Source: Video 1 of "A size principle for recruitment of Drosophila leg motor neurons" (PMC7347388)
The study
The authors use calcium imaging, electrophysiology and behaviour to ask how motor neurons and muscles in the femur control the tibia of the fly's front leg.

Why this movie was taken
It introduces the leg muscles and the muscle imaging set-up. It is an edited film with title and text slides. Part 1 shows the muscle layout; in the still supplied, muscle is red (phalloidin, which labels actin) and the blue-green outline is probably cuticle autofluorescence. Part 2 is a schematic of the restrained fly and flexible force probe, with wide-field calcium imaging of leg and body muscles. Part 3 shows simultaneous videos of an adult female pulling the probe with its right front tibia and of GCaMP6f in femur muscles (brighter when calcium rises; Mhc driver), plus probe movement, an EMG (extracellular recording in the leg) from one motor neuron, and fluorescence change (ΔF/F) for clusters of pixels grouped by correlated activity. Playback is slowed 3X; cameras ran at 170 Hz (leg and probe) and 50–60 Hz (calcium). Exact panel layout and scale are not known.

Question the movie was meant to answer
How does calcium activity in different parts of the femur relate to tibia movement and pulling on the probe?

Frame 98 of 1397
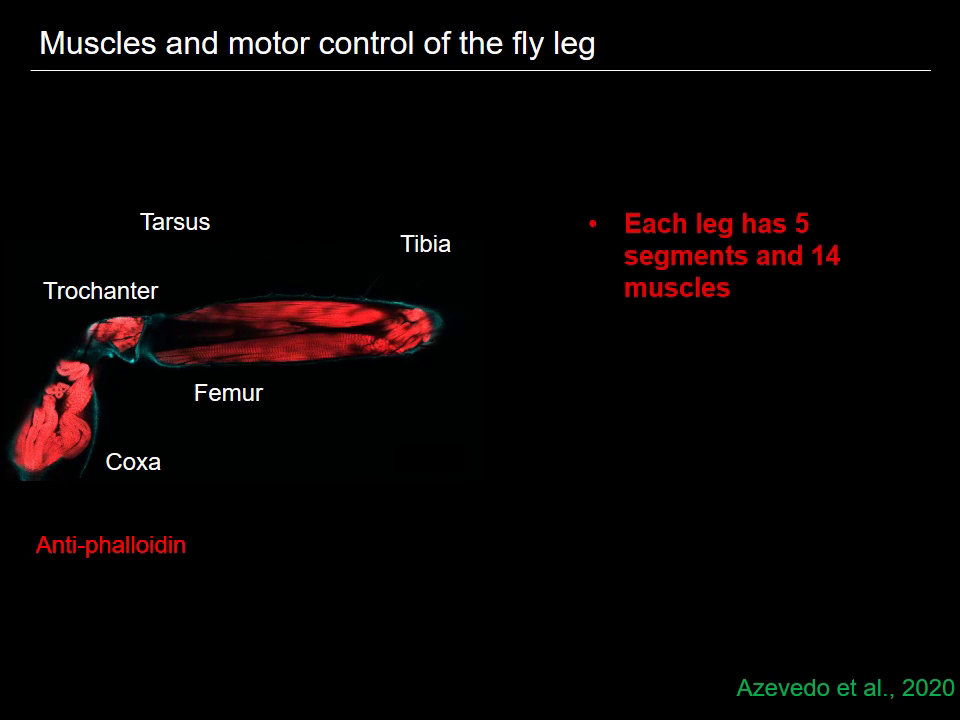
The fly's leg works by muscles pulling on a jointed, hollow exoskeleton, and the femur houses the muscles that move the tibia. In this section, phalloidin-labelled actin fills much of the coxa, trochanter and femur inside a thin cuticle wall. Femoral fibres lie in two main masses along opposite walls, converging toward the knee, with cross-striations clearest in one mass, as expected of sarcomeres in series. The dark space between them probably holds tendon, nerve, trachea or muscle outside this plane. The coxal bundles look folded, perhaps because they are slack or were distorted in preparation.

From other work, leg motor neurons in the ventral nerve cord release glutamate onto these fibres. Depolarization raises cytosolic calcium, which lets myosin pull on actin, and tendons carry the force across the joint, flexors and extensors opposing each other. The experiment will ask whether different parts of the femur raise calcium together or separately as the tibia pulls the probe.

For now the system is a stained, presumably fixed leg: phalloidin reports where contractile actin is, not whether it is active. The tibia and tarsus are named but not visible, and this one section cannot confirm the slide's count of 14 muscles.

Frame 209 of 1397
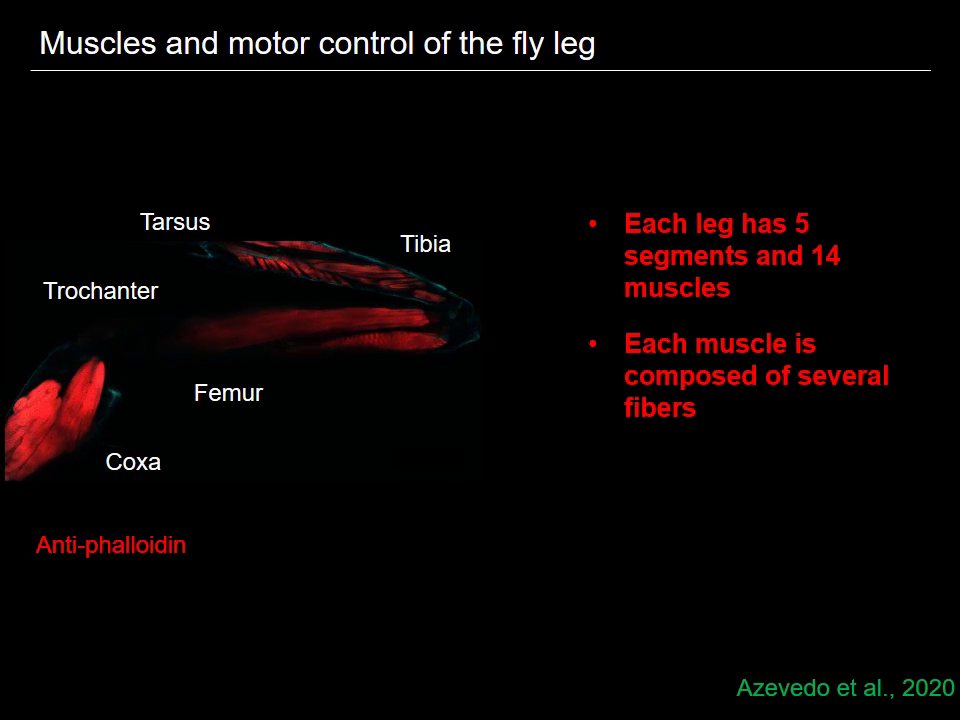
The leg stays still and fixed; the focal plane is stepping through its depth, so muscles appear and vanish without contracting. Trochanter muscle fades and femoral phalloidin dims from its coxal end as the plane leaves these tilted segments or signal is lost with depth, not because actin is lost.

The femur proves more fully packed than the first section suggested: at intermediate depths muscle occupies much of the dark gap, supporting the idea that part of it was muscle outside the plane. The coxal bundles also run straighter here, so the folding is confined to certain fibres or depths.

The tibia now appears, folded back along the femur at a sharply flexed knee. Its short fibres lie obliquely, in a feather-like row, probably inserting on a tendon. In other muscles this pennate layout packs more fibres in parallel, favouring force over shortening distance. Femoral muscles move the tibia, whereas these tibial muscles probably act on the tarsus. The separate fibres fit the slide's new statement, and could allow motor neurons to recruit parts of a muscle.

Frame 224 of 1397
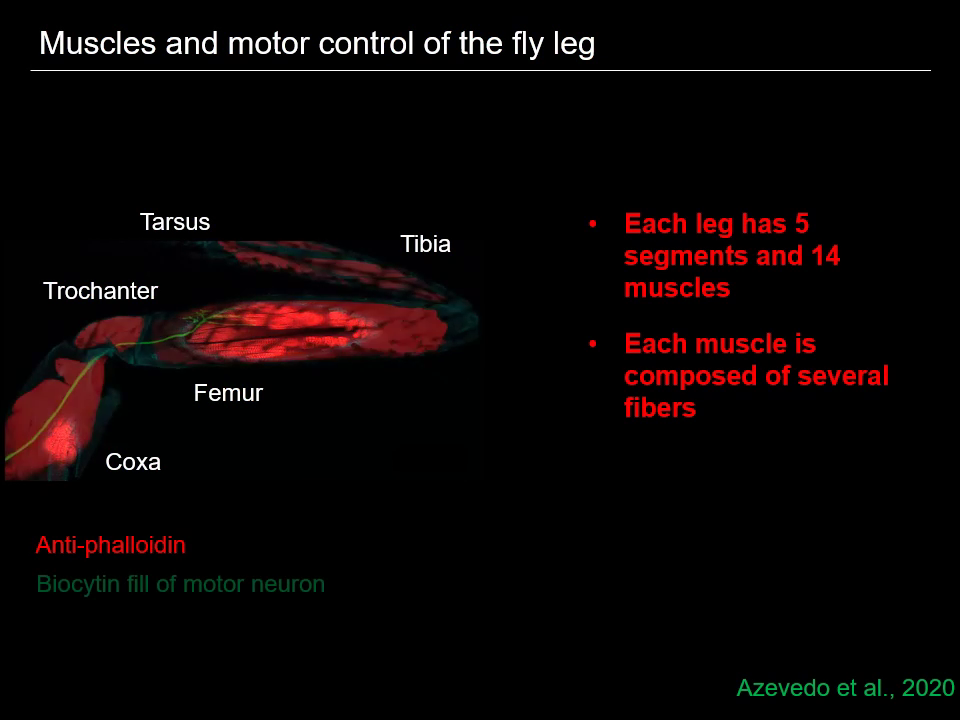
The leg now gains its command line: a single biocytin-filled motor neuron whose axon runs through the coxa, crosses the trochanter and enters the proximal femur, where it branches among fibres along one wall. The whole path fades in at once with its label, so the neuron is being revealed, not growing or firing. Its cell body lies outside the view, in the ventral nerve cord from other work.

The visible branches stay in the proximal femur, suggesting that this neuron addresses only some femoral fibres. That strengthens the idea of partial recruitment, though finer branches may still be hidden, and overlap in a blended image does not prove synaptic contact.

Just before, the last plane of the stack showed striated femoral fibres slanting from the cuticle toward a dark central cleft, where a tendon probably lies. The femur thus seems to have its own pennate muscle, presumably pulling on the tibia.

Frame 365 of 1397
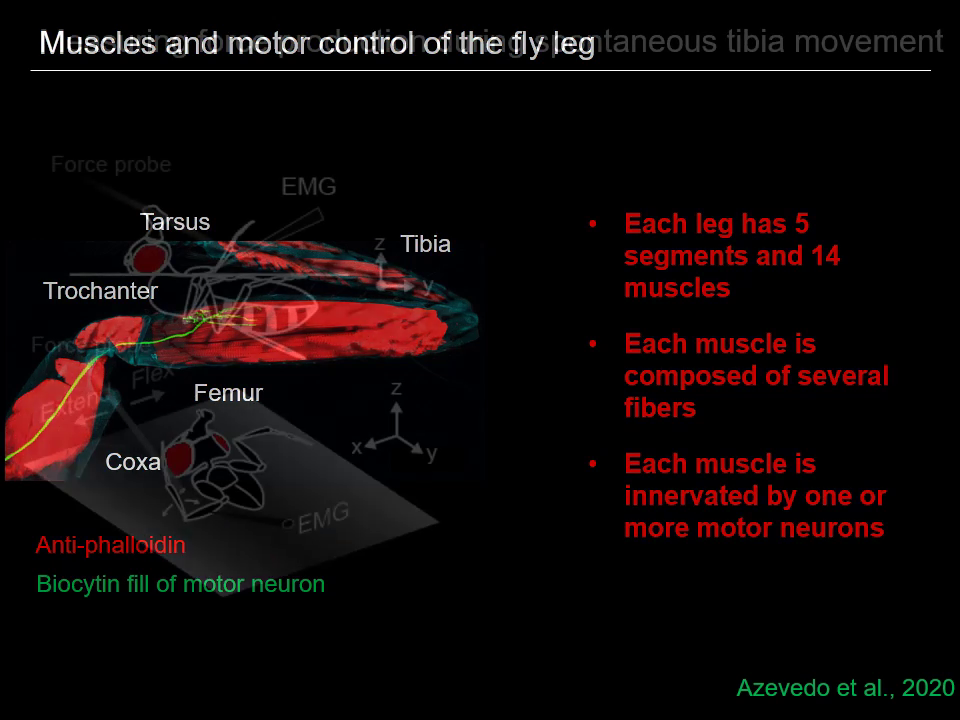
The motor neuron now reads as a dedicated line to part of the femur: its axon passes the coxal and trochanteric muscles without visible branches, then splits into a tuft in the proximal femur, with fine twigs running a short way toward the knee. The fill and the merged muscle view have only finished fading in, and the anatomy then holds still, so nothing has grown or contracted. The tuft lies near the wall facing the folded tibia, normally the flexor side, so this is probably a tibia flexor neuron. One neuron reaching such a limited territory, with the slide's statement that a muscle may have several motor neurons, supports graded recruitment, though a single fill cannot show how territories overlap.

The emerging schematic shifts from structure to function. It marks tibia flexion and extension against a force probe, with EMG. Flexor force should bend the probe until its elastic resistance balances the pull, so probe movement can report force alongside motor neuron spikes.

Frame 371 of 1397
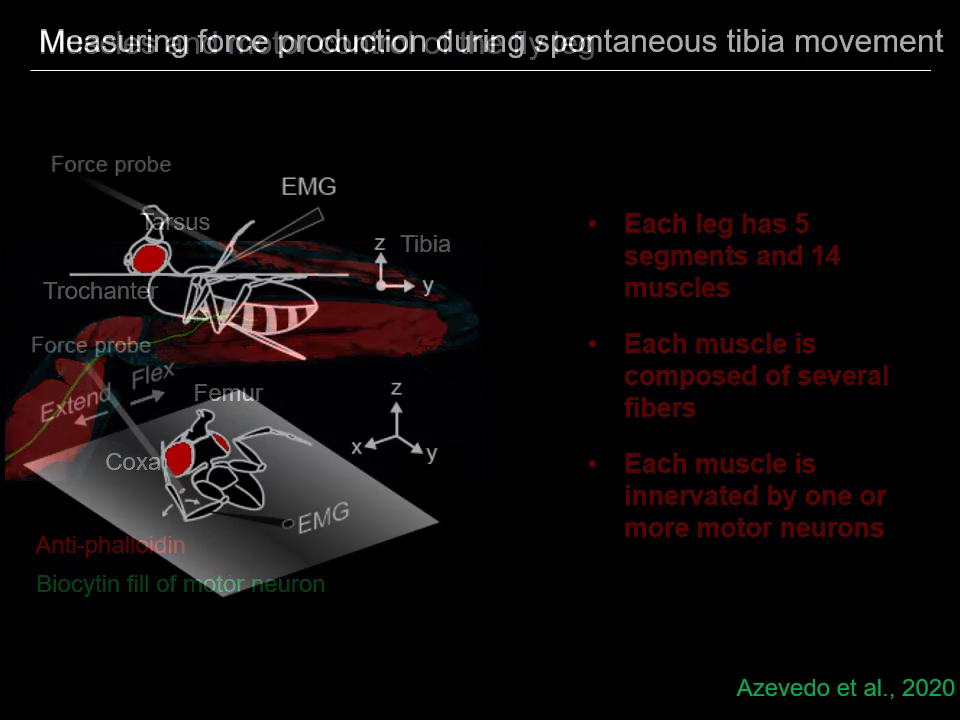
The biology now passes from a stained, fixed leg to a living, behaving fly, although so far only as a drawing. The phalloidin-labelled muscle and filled neuron fade evenly as the slide changes, so no tissue has changed.

The schematic holds the fly's body against a plate, with small arrows marking tibia rotation on the front leg, the probe reaching that leg and an EMG electrode approaching it. With the femur presumably fixed, femoral muscles would act mainly on the knee. The title's "spontaneous" implies that the fly's own nervous system commands the movement, probably shaped by leg proprioceptors sensing the load.

A flexible probe lets the flexors shorten as they pull, so contraction is not isometric. Its recoil could also re-extend the tibia once the flexors relax, so extension alone would not prove extensor activity; muscle calcium could help separate the two.

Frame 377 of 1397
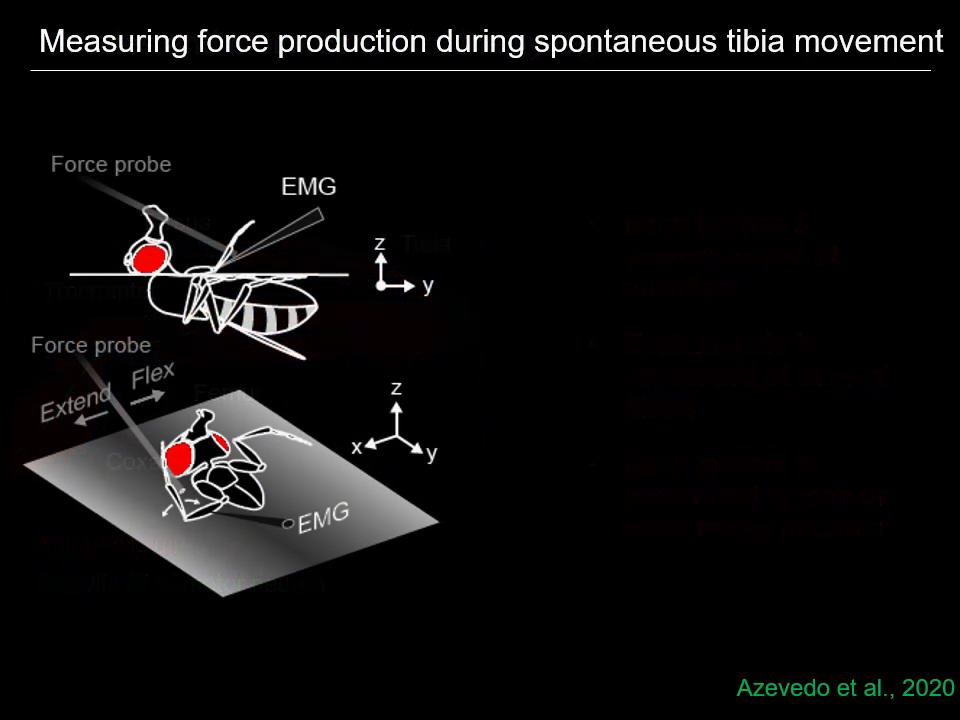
No tissue changed here. The stained leg and filled neuron have faded out completely, leaving a drawing that shows how the living leg will be loaded, not yet how it behaves.

The drawing sets the tibia up as a lever: the probe meets it well away from the knee, while arrows mark rotation about the joint. From general insect anatomy, femoral muscles pull on tendons attached close to the knee, so a small fibre shortening should sweep the tibia tip through a much larger distance, but with less force than the muscle itself develops. Probe movement would therefore report net force at the tibia, after flexors, extensors and passive joint stiffness have combined, and could not say which fibres produced it.

The EMG electrode appears to reach the femur, so it could sample motor neuron activity close to the muscle. Calcium imaging should add where in the femur that drive is turned into muscle activation.

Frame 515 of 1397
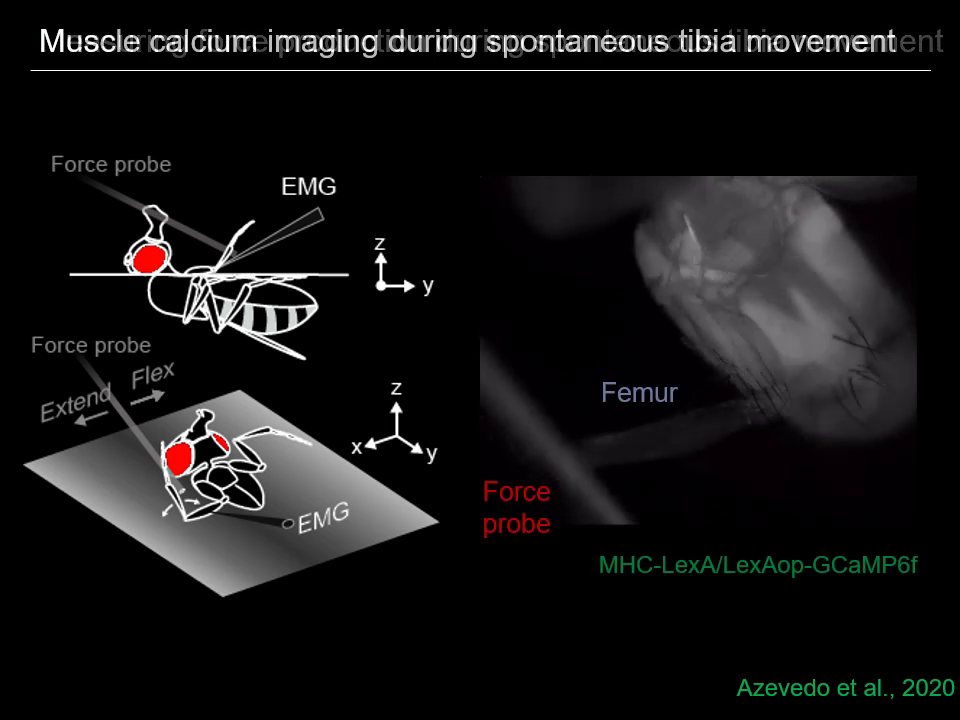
The living muscles themselves now come into view, carrying a calcium reporter, but a single image that is still fading in cannot show which fibres are active. The muscle myosin promoter (MHC) drives LexA, which switches on GCaMP6f, so body and leg muscles should all carry the sensor. When a motor neuron depolarizes a fibre, calcium released to start contraction should also bind GCaMP6f and brighten it.

The labelled femur is dim and slender, reaching toward the probe, while the bulky bristled segments at its base, probably coxae and neighbouring thorax, are brighter and patchy. That contrast need not mean the femur is resting: thicker muscle, more sensor, focus and cuticle autofluorescence would all raise baseline signal. Activity must therefore be judged as each region's change over time.

The view also includes muscles outside the femur, so it could show whether pulling recruits only tibia muscles or a wider postural effort. GCaMP6f decays slowly relative to single spikes, so it should smooth fast motor neuron firing.

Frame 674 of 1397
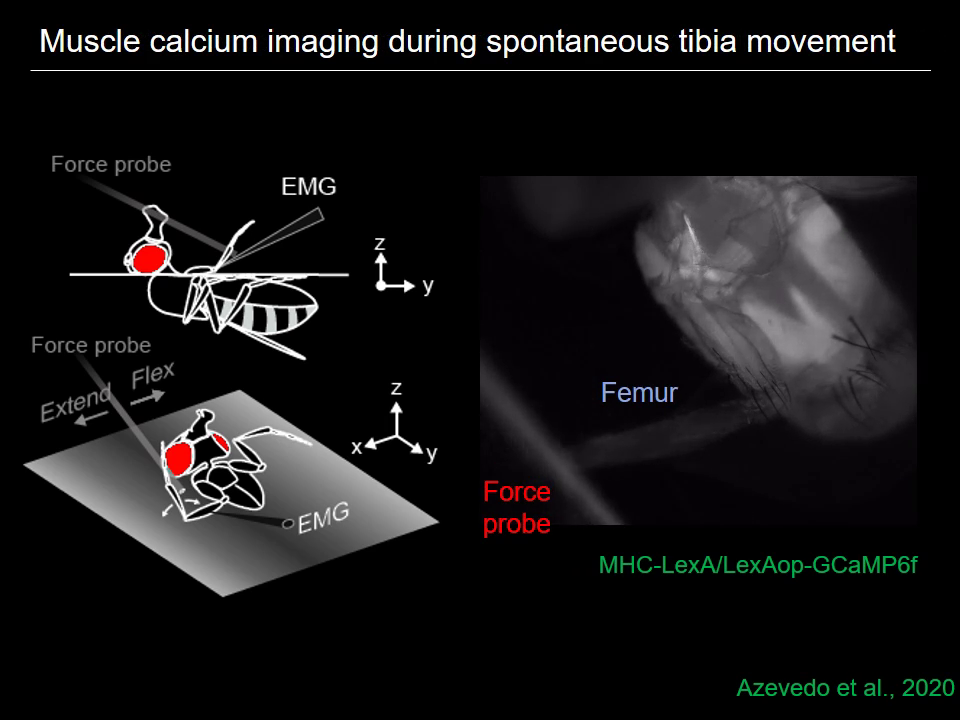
The fly activates separate muscles at the leg base and neighbouring thorax in changing combinations while the tibia pulls the probe in three bouts. The opening image is held still and then cut to a clip in which these muscles start dimmer, so that step is an edit, not relaxation. As the first bout ends, a narrow fibre band brightens by more than half and a fan-shaped patch beside it by about a third, and both then stay mostly bright. A wedge next to the large bright muscle mass then flashes on at least four times, while the mass itself hardly changes. These are probably local GCaMP6f rises driven by particular motor neurons, though fibres moving or tilting could contribute.

Basal muscles are bright with the probe drawn in and with it out, so they do not simply follow tibia force. They may be positioning or bracing the leg.

The femur, though dim, brightens by more than half with each bout and fades gradually after the probe has swung back. That lag fits muscle calcium outlasting the pull better than overlap with the folded tibia alone, although the view is too dim to say which femoral fibres drive the probe.

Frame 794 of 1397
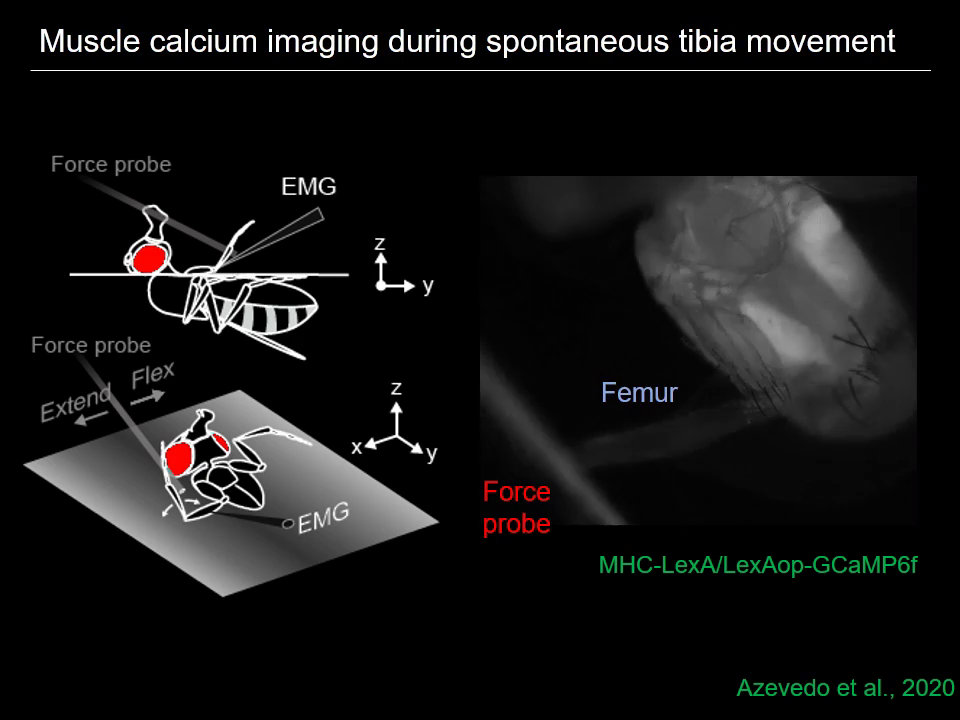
The fly now pulls the probe in three times and sustains the last pull. After two small tugs and a pause, the tibia draws the probe past the knee, lets it partly recoil, draws it in again, and after another partial recoil pulls it in and keeps it there. A faint segment folded beside the femur, probably the tibia, supports flexion.

During this hold the femur's GCaMP6f brightness climbs to about twice its resting level although the posture barely moves. Calcium therefore seems to accumulate in femoral muscle as the contraction is sustained, though the view cannot separate the fibres.

Soon after the hold begins, a patch at the leg base brightens strongly and stays lit. It stayed dim in the earlier pulls, which moved the probe about as far, so this muscle is not required for pulling and may brace or reposition the leg. The narrow band, fan and wedge remain bright, so they are not tied to each pull.

In the last frames the clip jumps back to its opening image, with the probe out and these muscles dim. That is a loop, not a release by the fly or a quieting of its motor neurons.

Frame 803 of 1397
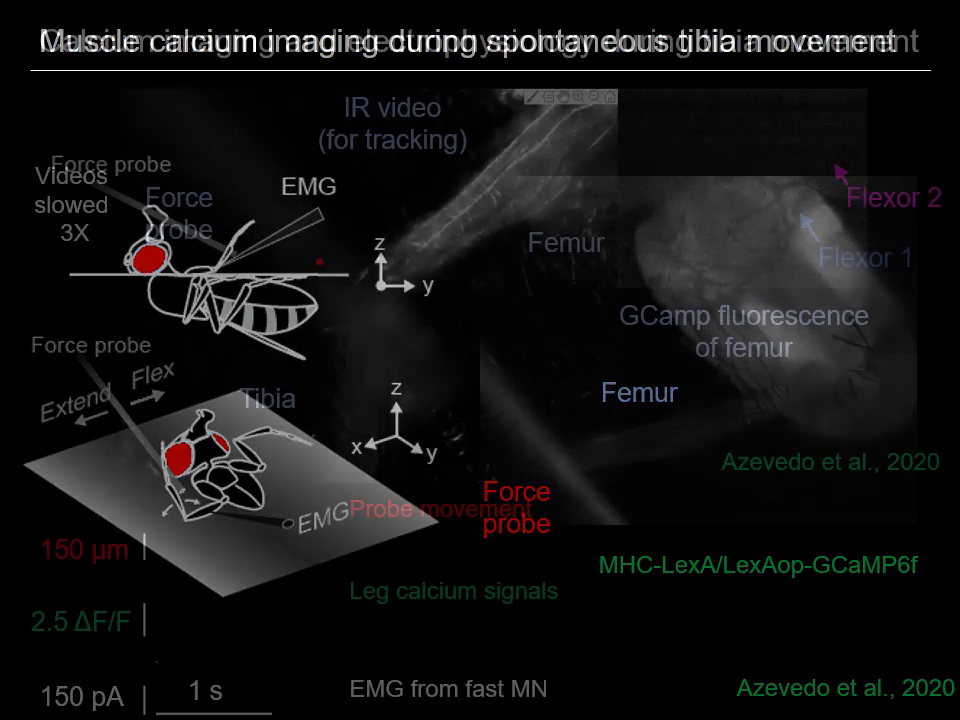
No muscle response can be read here: the thoracic and leg-base muscles dim along with the whole slide as it is replaced, not because their calcium falls. The new view narrows to the femur, tibia and probe, where flexor calcium can be compared directly with movement. Infrared light shows the femur with fine bright lines along its length, perhaps air-filled tracheae or fibre borders. The GCaMP6f view is still almost black, but it is fading in, so that does not establish rest.

Labels name two flexor regions, making partial recruitment testable: different motor neurons could raise calcium in one without the other. The EMG is assigned to a fast motor neuron. In other motor systems, such neurons usually join late and produce large force per spike, so pulls without their spikes would point to other flexor motor neurons. No traces have been drawn yet to test this.

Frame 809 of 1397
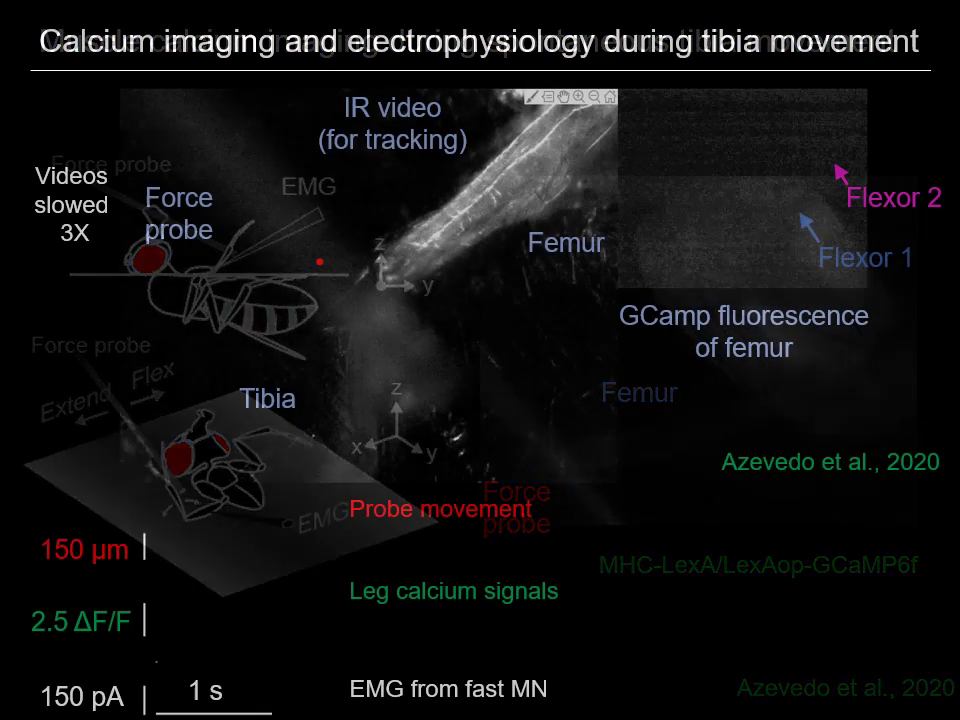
The femur shows no readable muscle response yet: it brightens evenly under infrared light as the slide fades in, without visible shortening or a clear change in posture. Infrared reports the leg's structure, not its calcium. A hazy, probably out-of-focus tibia now appears beyond the knee at a marked angle to the femur, so the joint is not fully extended, though passive probe load could set that angle as well as muscle force.

The GCaMP6f view is almost fully in, yet no clear femur outline stands out in it. Even a resting muscle carrying GCaMP6f would be expected to glow faintly against its surroundings, so weak excitation or display range is at least as likely as quiet flexors. The slightly brighter patch at the Flexor 1 arrow overlaps the fading thoracic image and should not be read as muscle recruitment. With no traces drawn, fast motor neuron activity remains unknown.

